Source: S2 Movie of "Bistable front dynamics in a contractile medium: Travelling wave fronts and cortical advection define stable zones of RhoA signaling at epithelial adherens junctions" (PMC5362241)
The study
The authors combine a mathematical model with live imaging of confluent MCF-7 human mammary epithelial cells to ask what sets the spatial distribution of active RhoA at the apical cell-cell junctions (zonula adherens), and what part actomyosin contractility plays.

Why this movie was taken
It is the contractility-inhibition experiment. Cells express GFP-AHPH, a location biosensor from the C-terminus of anillin that binds GTP-loaded (active) RhoA; the single greyscale channel shows where the reporter is. Before treatment the reporter is known to mark the apical junctions. The ROCK inhibitor Y-27632, used to block myosin II contractility, is added at 3 min (final 60 µM); the label "+Y27632" is already printed at 0 min. Spinning-disc confocal, one z-stack per minute, 0 to 99 min, clock printed. Stacks were viewed in the plane of the apical surface; the projection used for this file is not stated. Acquisition was 0.211 µm per pixel; there is no scale bar, and whether the file was rescaled is unknown.

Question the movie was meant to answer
Does the distribution or intensity of active RhoA at the junctions change after the inhibitor is added, and if so how and when?

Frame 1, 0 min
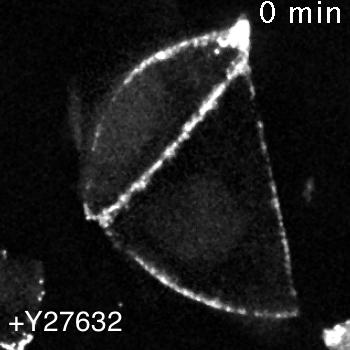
Two neighbouring MCF-7 cells expressing GFP-AHPH hold active RhoA in a narrow apical belt, the zonula adherens, where E-cadherin couples their cortices. From other work, RhoA is switched on there by the exchange factor Ect2 and off by GAPs such as p190B. RhoA-GTP activates ROCK, which raises myosin II activity and so tension. Myosin II in turn anchors ROCK1 at the junction, which antagonises Rnd3 and so keeps p190B away, sustaining RhoA (PMC5629210). Y-27632 tests whether the active zone depends on this contractile feedback.

The drug arrives only at 3 min, so this is the untreated baseline despite the label. The reporter is concentrated in a nearly straight, clustered band along the shared junction, with only a faint, partly nuclear pool inside the cells, consistent with a confined RhoA zone on a taut contact. The outer borders differ: the upper cell's arc is nearly as bright as the shared junction close to the vertex, whereas the lower cell's straight border is thin and patchy. Both probably face neighbours with little or no reporter, so RhoA-GTP seems to vary from contact to contact, beyond any doubling of GFP where two expressing cells meet. Signal is strongest at one vertex, which could be a RhoA hotspot or folded membrane. The vertex and about a third of the belt's crest are saturated, so their starting levels are underestimated. Straightness suggests tension but does not measure it.

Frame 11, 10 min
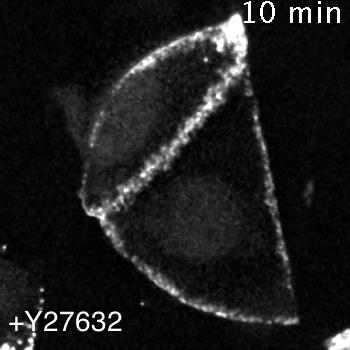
Active RhoA is losing its tight confinement to the shared junction, but has not been lost from it. The AHPH band stays narrow through about 5 min, widens clearly from 7 min, and by 10 min is about one and a half times as broad, more granular and less intense along its crest. Its summed signal does not fall. The straight border and the upper cell's arc thicken too, whereas the lower cell's curved border mainly dims. The lag of about 4 min after Y-27632 arrives probably covers drug entry, ROCK block and myosin II dephosphorylation.

The cells relax at the same moment: from 7 min the curved border of the lower cell and the arc of the upper cell move outward, although the vertices shift little. Falling cortical tension would explain both events. As contractility falls, the cortex probably stops concentrating the RhoA machinery at the zonula adherens, so the reporter spreads across it; spreading alone could dim the crest without RhoA inactivation. Because the cells change shape together with the zone, relaxed membranes that tilt or ruffle could also widen the band. Simple defocus is less likely, because individual grains remain sharp.

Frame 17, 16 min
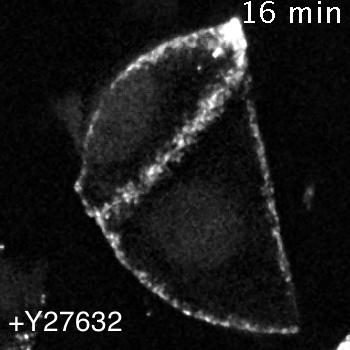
Active RhoA keeps spreading at the shared junction, more slowly than in the first widening and mainly toward the lower cell. From 10 to 16 min the AHPH band's lower-cell edge creeps outward and its crest breaks into clusters separated by weaker stretches. From about 13 min the end away from the bright vertex frays, with a thin strand and loose patches replacing a compact belt. With ROCK blocked, falling tension probably no longer gathers the RhoA machinery into one line, leaving separate cortical patches; ruffled or tilted membrane could look similar.

The two cells continue to relax. The lower cell's curved border bows steadily outward and the upper cell's arc moves out a little more, so together their apical outlines cover roughly a tenth more area than at the start. The borders differ in reporter: near the saturated vertex the upper border gains a mottled inner fringe, the far part of the lower cell's curved border loses its thick patches and becomes thinner and beaded, and the straight border keeps the extra width it gained by 10 min. The diffuse pool inside the cells does not visibly rise, giving no sign of bulk reporter release, although a diluted pool could escape notice.

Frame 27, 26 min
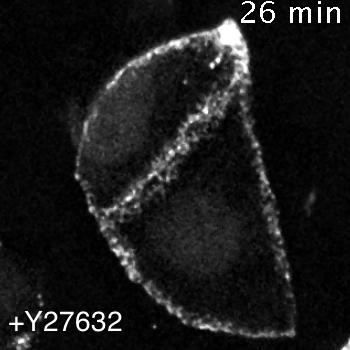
Active RhoA at the shared junction has changed from a broken band into a loose, dimmer mesh, with no clear return to a single belt. Between about 19 and 21 min, short spurs and gaps appear on the lower cell's side and rearrange within minutes. By 26 min a thin beaded line persists along the upper cell's side, with an open fringe on the other. Without ROCK-driven tension, RhoA patches probably turn over or drift without being gathered to the contact line; ruffling or a tilted contact could also make the band lopsided. The junction's summed signal has fallen only slightly, so most of the dimming is spreading.

A new domain starts on the lower cell's curved border next to the junction's end: AHPH there thickens from about 20 min and severalfold more reporter lies there by 26 min. The rest of that border bows further outward, the straight border stays broadened and grainy, and the upper border loses its mottled fringe. The faint internal pool, probably partly nuclear, stays similar, so these frames favour redistribution over wholesale loss of RhoA-GTP.

Two bright puncta that had lain against the vertex cluster separate into a clear pair by about 20 min and move into the upper cell, following a dimmer punctum. Vesicles leaving the junctional corner would do this; AHPH there need not mean junctional RhoA.

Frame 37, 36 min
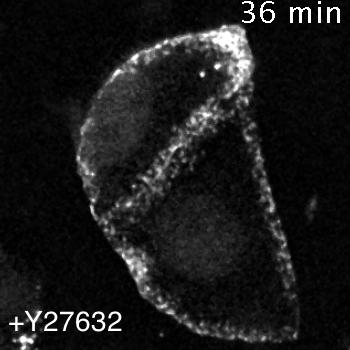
Active RhoA is now loosening at its strongest site. The vertex, compact and saturated at 26 min, spreads along the upper cell's adjoining side from about 31 min, and by 36 min is a blunter, speckled patch with many grains resolved. Contractility may have held RhoA-GTP and its binding partners there; a slackening membrane fold opening out would look much the same. Saturation at the start means any loss cannot be measured.

The shared junction does not widen steadily. Its AHPH mesh opens and rearranges within minutes, looks more line-like again around 33–34 min, then ends as a broad scatter of grains, without the beaded line that ran along the upper cell's side. RhoA patches therefore remain dynamic but no stable belt forms, probably because ROCK-driven flow no longer gathers them.

The domain on the lower cell's curved border becomes a dense patch by about 31 min, beside a small outward kink, and the upper border regains some mottled fringe. The two puncta in the upper cell move further from the vertex and further apart. The internal pool is similar, still favouring redistribution.

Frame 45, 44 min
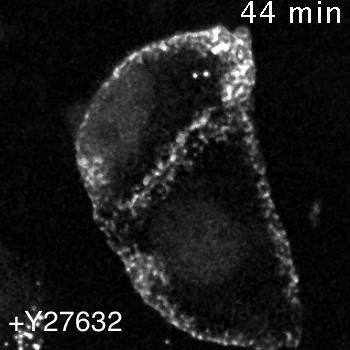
Active RhoA is now leaving the shared junction and gathering in broad patches near the cell corners. From about 41 min the junction's scattered AHPH grains thin out, and its summed signal falls by about a quarter within this interval. By 43–44 min a narrow, beaded line lies along the upper cell's side with sparse grains on the lower cell's side. A line can therefore re-form under ROCK block, but it is dimmer than the starting belt and bends near the vertex, as a slack contact might.

The vertex patch extends down the upper cell's side and opens into a coarse mesh, with a small rounded bulge at the corner by 44 min. The lower cell's curved-border patch becomes less dense as it spreads inward, and a new patch grows at the upper cell's opposite end from about 40 min. Without strong contractility, RhoA domains probably spread over the cortex. Ruffles, or sloping membrane where cells overlap, could look the same, so patch area cannot be read as RhoA activity. The reporter summed over both cells does not fall, so bleaching does not explain the junction's loss. The diffuse internal pool stays similar.

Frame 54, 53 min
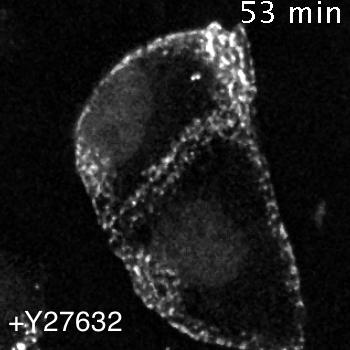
Active RhoA does not hold the line that re-formed at the shared junction, and the junction goes on losing reporter, about another quarter since 44 min. The beaded AHPH line persists through 46–47 min, breaks into a wider mesh by 48–50 min, then resolves by 52–53 min into two roughly parallel, grainy rows with a darker gap. Under ROCK block, RhoA patches apparently can align but not stay gathered. The rows could be separate cortical zones in the two cells, or two edges of one tilted contact.

The vertex domain extends toward the shared junction and joins its end. Its compact clumps give way to a mesh with elongated strands along the upper cell's side by 53 min, probably ridges or folds of slack cortex carrying RhoA-GTP. The lower cell's curved-border patch also becomes more strand-like and reaches further inward, while much of the upper border stays thin.

The two bright puncta inside the upper cell, which were far apart at 36 min, draw together and nearly touch from 50 min; they may be vesicles or centrosomes, so I would not read them as junctional RhoA. The diffuse internal pool stays similar.

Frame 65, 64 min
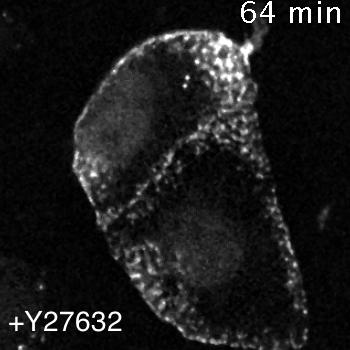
Without ROCK, active RhoA keeps rearranging across broad corner domains instead of returning to a stable belt; the shared junction holds only about a third of its starting reporter. In the upper cell's corner, the elongated AHPH strands give way by 57–58 min to a coarse mesh of clumps and ring-like gaps, as if slack cortical folds were remodelling. A second, finer-grained domain fans across the lower cell's adjoining corner. A dark seam between the two is visible from about 59 min, and by 64 min a thin transverse line continues the junction between them, probably the displaced cell-cell boundary.

The shared junction alternates again: a line on the upper cell's side at 55 min, a looser mesh, two rows around 62 min, then a weak, bent line at 64 min. Alignment is therefore recurrent but transient.

The upper cell rounds its outer corner and puts out a small bulge by 60 min, from which a faint protrusion extends from about 62 min, probably because weakened cortical contractility permits it. The lower cell's curved-border patch spreads inward as curved strands.

The two puncta separate slightly and turn together; such pairing would suit centrosomes, but their earlier movement out of the vertex cluster suits vesicles equally.

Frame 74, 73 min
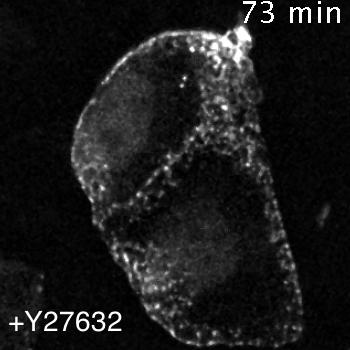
Active RhoA is becoming concentrated at the outer corner of the upper cell, while the rest of that domain thins out. AHPH brightens around the protrusion's base from about 68 min, and by 73 min forms a saturated cluster with ring-like gaps; the adjoining mesh becomes finer and dimmer, and the faint protrusion itself fades. RhoA-GTP is therefore still locally enriched under ROCK block, but away from the shared junction. Folded membrane packed into the corner could also explain the brightness.

The transverse line between the two corner domains blurs by about 67–68 min and their meshes abut without a clear divide, so the cell-cell boundary cannot be placed there. A faint, scalloped fringe also appears along the upper cell's side by about 67–73 min, probably slack cortex ruffling or bulging.

The shared junction goes from a clumpy mesh to sparse grains at 70 min, then to a dim beaded line, again without recovering its belt. The lower cell's curved-border strands break into grains and short rows. The two puncta remain paired, and the internal pool stays similar.

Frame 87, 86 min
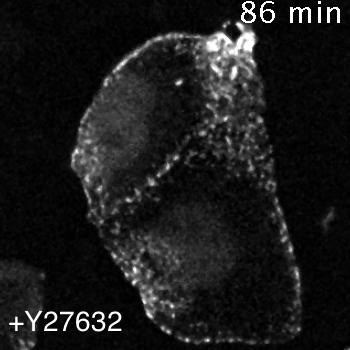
Active RhoA is settling into two arrangements: a thin line on some contacts and broad, remodelling domains at the cell corners. The shared junction's AHPH line narrows from about 77 min, is sharpest near 80 min and remains at 86 min, though weak and lost in the mesh near the upper cell's corner. This alignment outlasts most earlier ones, so some junctional organisation probably needs little ROCK activity, perhaps through adhesion itself or residual myosin II. The lower cell's straight border also looks thinner, going from a granular band to a beaded line.

In the upper cell's corner, the mesh forms large rings by 77 min, then brightens into short rods by 86 min. A rounded, bright bulge stands out from the saturated cluster by about 75–77 min. The reporter-poor slit beside it enlarges from about 79 min into a round gap, perhaps between membrane folds or inside a bleb. A faint sheet at the cell's side around 79–81 min recedes, consistent with ruffling. Below, the lower cell's grainy domain spreads along its border.

The opposite end of the upper cell becomes a pointed bulge. The paired puncta close together and sometimes cannot be resolved; the internal pool stays similar.

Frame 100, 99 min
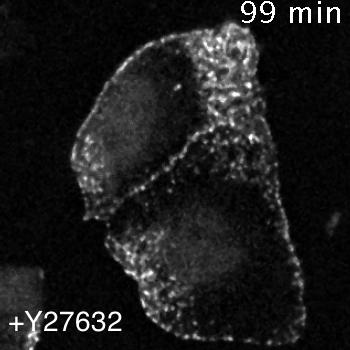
Active RhoA ends the movie divided between a thin line at the shared junction and broad meshes at the corners. The junction's AHPH line breaks into side loops at 90–92 min, then resolves by 97–99 min into its most continuous, narrow form since treatment. It is still thinner and more sinuous than the starting belt and carries about a third of that belt's summed signal, so RhoA alignment can recover without ROCK, perhaps through adhesion or residual myosin II, but not the belt's original strength, and apparently not its tautness.

In the upper cell's corner, the reporter-poor gap closes by about 92 min, and the saturated cluster gives way to a bright mesh with transverse ridges, probably folded, slack cortex. The junction line now meets the edge between this mesh and the lower cell's sparse grains, as the transverse line did at 64 min, so this edge is probably the cell-cell boundary.

On the lower cell's curved border, the domain brightens and becomes denser from about 90 min. Beside it, at the junction's opposite end, the cell's margin draws inward from about 92–95 min, leaving a notch beside a small spur. Local loss of adhesion or an unlabelled neighbour pushing in could explain it. The internal pool and the reporter summed over both cells have not fallen, so redistribution remains the best reading; total RhoA-GTP is unmeasured.

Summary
At the zonula adherens, RhoA-GTP drives myosin II through ROCK, and other work shows that myosin II in turn sustains RhoA by keeping Rnd3 and p190B away (PMC5629210). Tension and inward cortical flow probably also keep the zone narrow. At 0 min these two MCF-7 cells hold AHPH in a straight, narrow belt along their shared junction. Y-27632 arrives at 3 min. From about 7 min the belt widens and its crest dims while its summed signal holds; at the same time the cells relax, and their apical outlines cover about a tenth more area by 16 min. By 26 min the belt is a lopsided mesh and a patch is forming on the lower cell's curved border; the vertex loosens from 31 min. From about 40 min the shared junction loses reporter, down to about a third by 64 min, while corner domains extend inward and remodel into strands, rings and ridges. The junction alternates between weak lines and scattered grains, then ends at 97–99 min with a thin, sinuous line. Contractility therefore seems to keep the RhoA zone narrow and anchored at the junction more than to create it.

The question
The movie largely answers. Distribution changes in two steps: the junctional belt widens from about 7 min (0 versus 10 and 26 min), and then reporter is lost from the junction while domains form near the corners, from about 20–30 min on the curved border and about 40 min elsewhere (44, 73 and 99 min). Peak intensity at the shared junction falls by 10 min, but its summed signal stays near the starting level until about 36 min; neither recovers when a line re-forms. Signal summed over both cells does not fall, so bleaching does not explain the loss. Total RhoA-GTP cannot be judged: vertex and belt are partly saturated at the start, the projection is unstated, and AHPH also shows where membrane folds or tilts. The study's companion movies support a drug effect: untreated cells keep narrow borders for two hours, though some dim, and broad, grainy borders thin over an hour or more after drug washout. This is still one cell pair, and the timing cannot prove that myosin II loss, rather than another ROCK target, is the cause.

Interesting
1. The corner domains grow while keeping fairly distinct edges against the dark cell interior (44–99 min). RhoA activation may spread as a self-reinforcing front once inward flow weakens; sloping, folded membrane is a serious alternative. In the companion movie of p190B-depleted cells the drug also leads to discrete bright patches, so p190B may not be needed for them, but an untreated cell shows a granular corner too. Confidence is low to moderate. Co-imaging a membrane marker and a RhoA-binding-dead AHPH, with x–z views and cortical flow tracking, would separate them.

2. A continuous junctional line returns at 97–99 min with the drug apparently still present. Adhesion-based RhoA activation, residual myosin II or fading inhibition could explain it. I am confident of the line, not its cause. Re-dosing, blebbistatin, phospho-myosin staining and E-cadherin or Ect2 depletion would test these.

3. Two puncta separate from the vertex cluster by about 20 min, move into the upper cell, part until about 36 min, then draw together, turn together and are barely resolved at 99 min. They may be vesicles or centrosomes, and reporter there need not mean active RhoA. Confidence in identity is low; centrin and endosome markers, plus the binding-dead reporter, would help.

